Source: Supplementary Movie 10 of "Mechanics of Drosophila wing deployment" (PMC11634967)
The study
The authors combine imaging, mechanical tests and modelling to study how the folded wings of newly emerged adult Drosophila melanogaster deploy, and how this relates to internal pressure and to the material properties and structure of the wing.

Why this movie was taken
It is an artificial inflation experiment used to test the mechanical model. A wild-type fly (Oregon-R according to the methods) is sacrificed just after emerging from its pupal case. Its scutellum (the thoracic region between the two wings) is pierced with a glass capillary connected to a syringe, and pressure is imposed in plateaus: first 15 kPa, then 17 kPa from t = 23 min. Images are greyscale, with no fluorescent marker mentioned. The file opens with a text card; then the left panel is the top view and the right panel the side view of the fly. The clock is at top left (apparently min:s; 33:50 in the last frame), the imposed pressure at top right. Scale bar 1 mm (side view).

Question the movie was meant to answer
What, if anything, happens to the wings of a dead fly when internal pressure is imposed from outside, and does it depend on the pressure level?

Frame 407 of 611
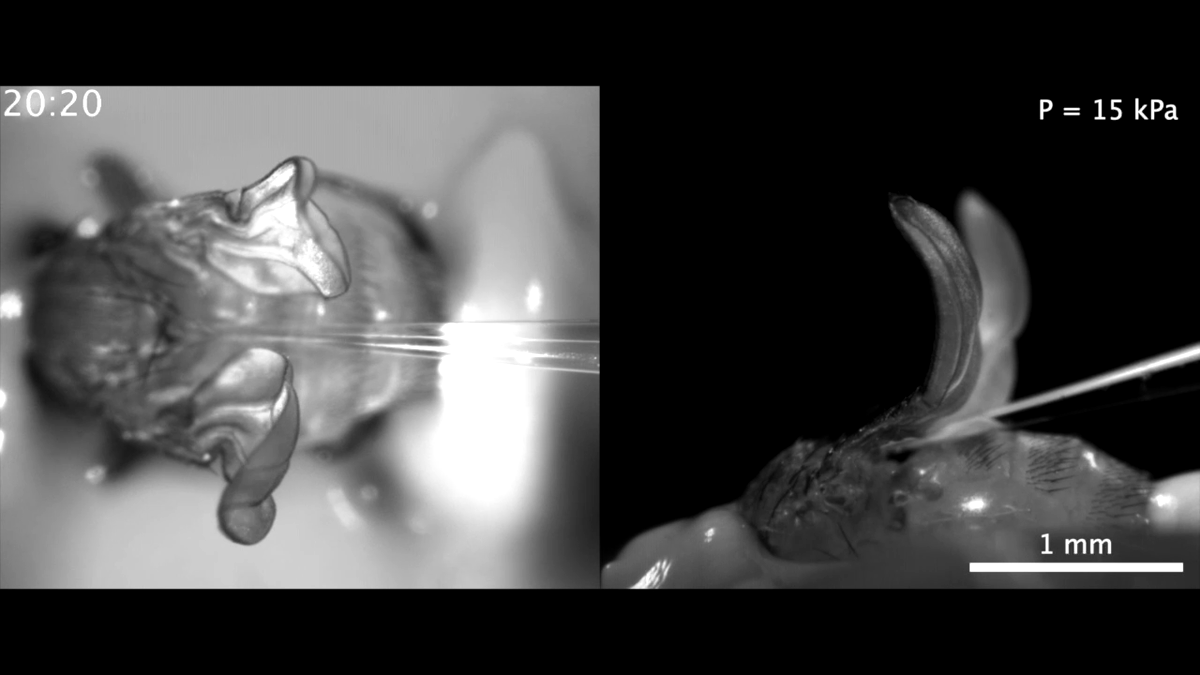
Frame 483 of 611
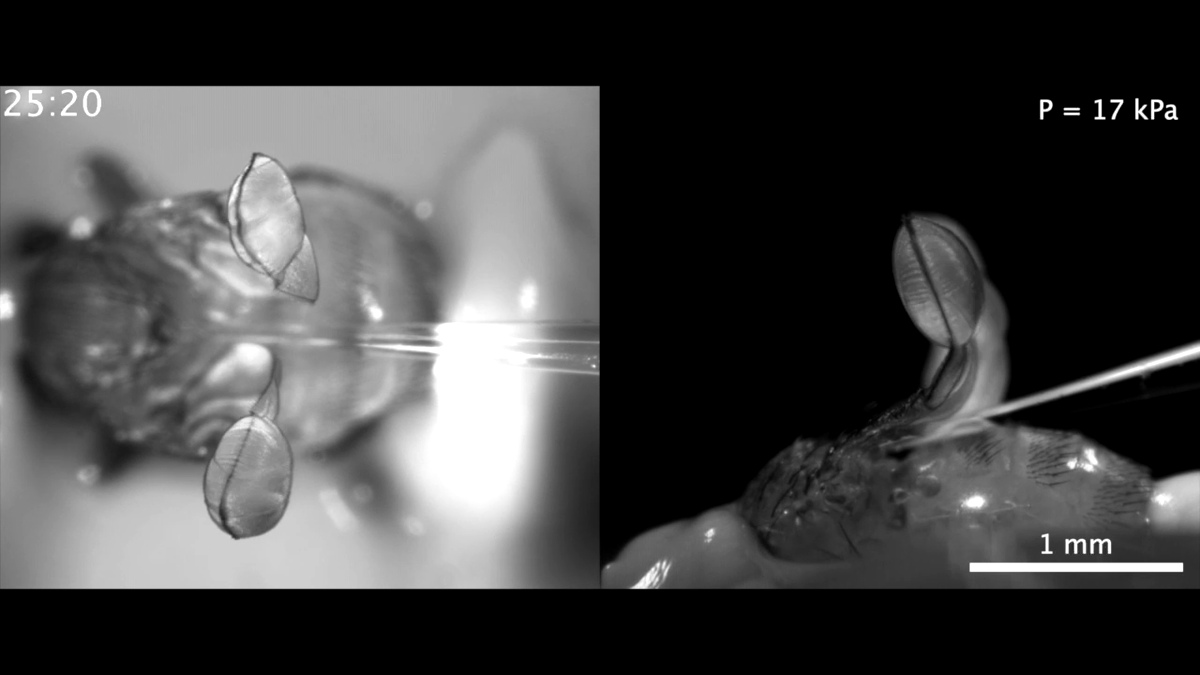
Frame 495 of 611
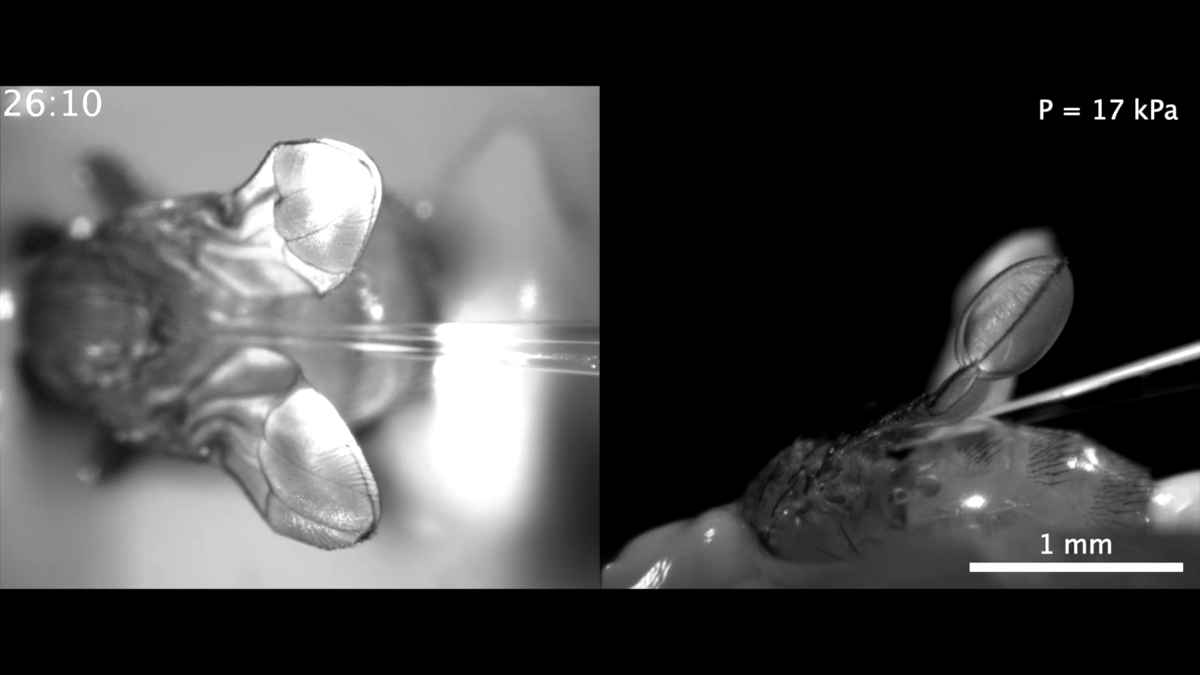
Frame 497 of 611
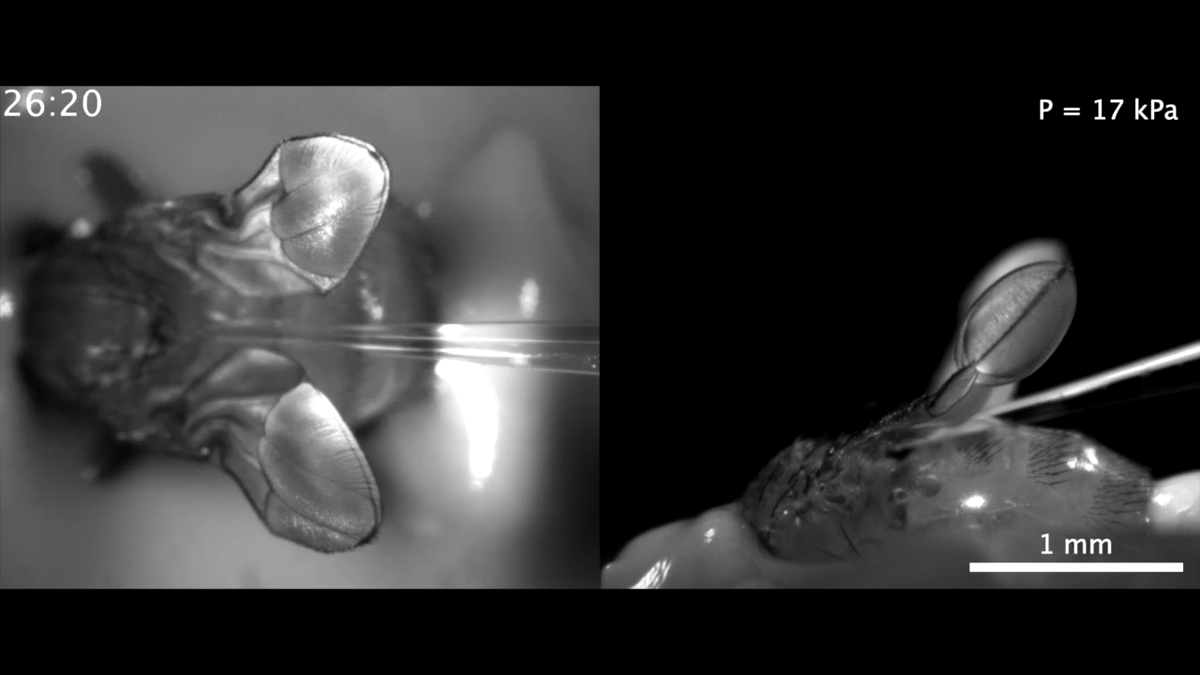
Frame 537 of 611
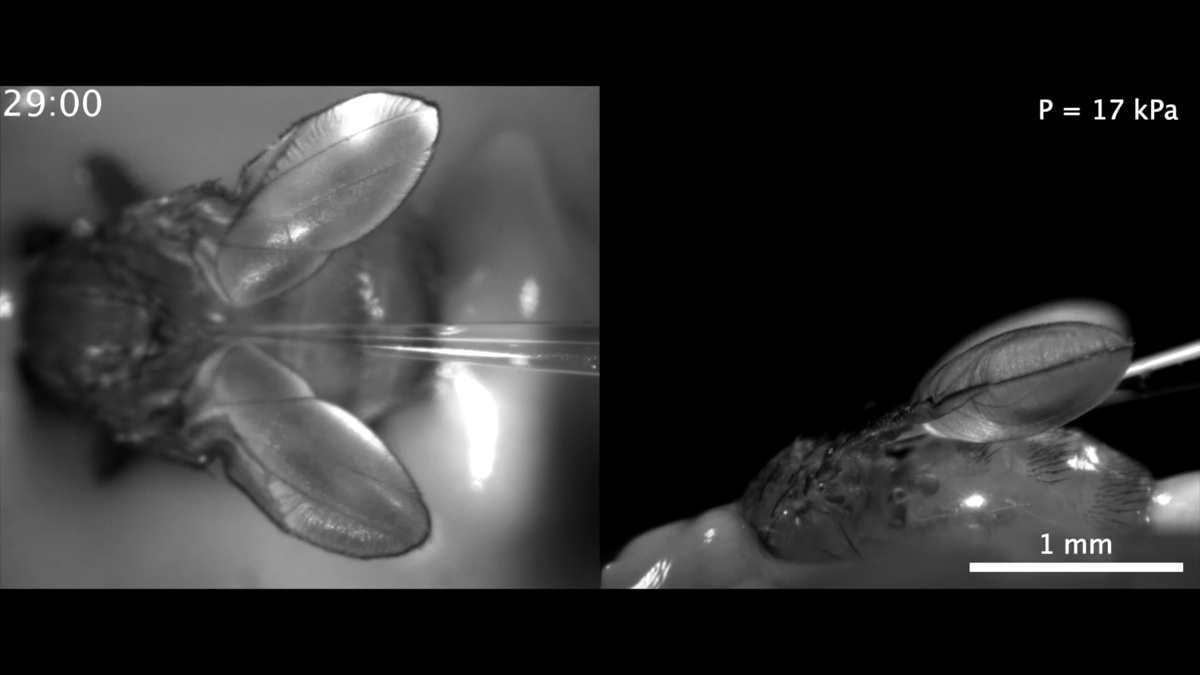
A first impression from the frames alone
Separation of the sheets starts at the bend in mid-blade, not at the hinge or tip. Seen: within about ten seconds of the step a blister appears near the middle of the curled blade and grows mainly toward the tip. Inference: if the links were equally strong and loaded only by fluid pressure, failure should begin anywhere or nearest the inlet. Starting at the bend suggests that curling adds tension or shear to the links, or that they were weaker there, perhaps damaged by the earlier crease. Links at the base may instead be denser or better supported by veins.

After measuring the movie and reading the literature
Over-pressurised fly wings first blister beside the front edge
In one dead, newly emerged fly put under too much internal pressure, both curled wings (2 of 2) first blistered in the strip beside the front edge, well away from the hinge; in the one wing that could be seen side-on the blister began about halfway along, at the bend, and the cause is untested.

The two sheets of a newly emerged fly wing are held together by pillars. The paper reports that above 17 kPa these give way and the wing balloons. Where does that begin, and why? The cause cannot be tested here: no other movie inflates a wing to rupture, only one fly is shown, no wing is held flat, and pillars are not visible.

The observation itself holds. The left wing is intact at 23:00. At 23:10, the first sample labelled 17 kPa, a blister lies beside the leading margin in both cameras, at about 0.40-0.66 of the blade from tip to hinge. Both sheets bulge. It reaches near the tip within about 80 s, while its hinge-side edge creeps until about 25:50. The base opens last. No splice or exposure change coincides. 'Within ten seconds' is one sampling interval.

The right wing gives a partial replicate. It is intact at 24:20 and blistered at 24:30, again in the outermost compartment. Aligned differences rise well above the preceding interval in both wings (p99 57.4 vs 20.6 left, 37.6 vs 10.5 right). The sites overlap but are not identical: about 0.75-1.0 along the compartment on the left, 0.45-0.85 on the right. So 'leading-edge compartment, away from the hinge' stands at 2 of 2 wings, and 'mid-blade at the bend' at 1 of 1, because the right wing is hidden in the side view.

Explanation is open. Failure near the inlet is not expected, since the paper reports fluid throughout the porous interior. The left blister lies on the bend, but the bend is broad, and at one of three thresholds curvature has no maximum there. A rough estimate (inference) puts curling's extra pillar load at 1-10%, no more than the 13% pressure step. The old crease lies at the blister's distal edge. Curly wings bend without blistering, at far lower pressure. A local weak zone fits best, at about 50%; curling and chance remain.

The paper describes rupture, blisters and curling, and Supplementary Fig. 14b shows a distal balloon over a closed base at 25 min. Figure 4 does not picture the experiment. Start site, growth direction and left-right comparison are not described. The nearest outside paper opened, PMC4072764, shows genetic blisters, some central, without imposed pressure.

Verdict: a real, minor detail of a reported failure, in one fly. Mapping start sites in more inflated flies, with wings flat or curled, would decide.

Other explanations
1) Curling loads the links at the bend: ~25%. For: left blister lies within the curved stretch; straighter base opens last. Against: curvature maximum depends on threshold and is absent at one of three; rough estimate (inference: 2.9/mm x ~30 um spacing = ~0.09 mismatch) gives ~1-10% extra pillar load, no more than the 13% pressure step. Curly wings bend without blistering, but at natural pressure, so that only shows bending alone is not enough. Untested in the right wing.
2) Damage at the old transverse crease: ~10%. The kink in frames 171-181 is ~0.36 from the tip (by eye), at the blister's distal edge, not its centre; uneven stretch makes this weak.
3) Random flaw in each wing: ~15%. Same compartment argues against; one fly and non-identical spots leave it open.
4) Reversible ballooning (pillars overstretched, not broken) is a different account of how the front spreads; not separable because pressure is never lowered. The paper's model predicts a steep rise of stretch with pressure (Fig. 4d).
5) Splice, lighting or focus artefact: <2% for the left (two cameras). The right-wing onset rests on the top camera alone, with later frames confirming it.

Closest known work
Nearest opened: PMC11634967 (source): same event, same fly. Left as new: where separation starts, its step across veins, the 80 s left-right delay, and the base opening last.
PMC4072764 (passages opened): RNAi blisters over the whole wing or in a central position; genetic end points, no imposed pressure, no onset.
PMC2925898 (passages opened): blistering through precocious cell death and hemolymph accumulation; no start site.
PMC4654585 (passages opened): Curly/Duox needed to bond the two cuticles; no pressure-driven separation.
Not opened, search openings only: PMC10041104, curvature-driven delamination of films; PMC3425546, cross veins as crack barriers in locust wing membrane.

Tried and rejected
Precursor gap at 15 kPa: the bright streak near the later site at 413-449 drifts with the curling wing and has no outline bulge; read as a highlight.
Exact match to peak curvature: fails at one of three thresholds; an earlier local-derivative trace was too noisy.
Exact mirror site in the two wings: narrowed to 'same compartment' after a check.
Right wing in side view: not measurable.
Crease coincidence: landmarks too uncertain.
Controls in Movies 1, 4, 12, 13: sampled frames show no blister but pressures are not comparable.

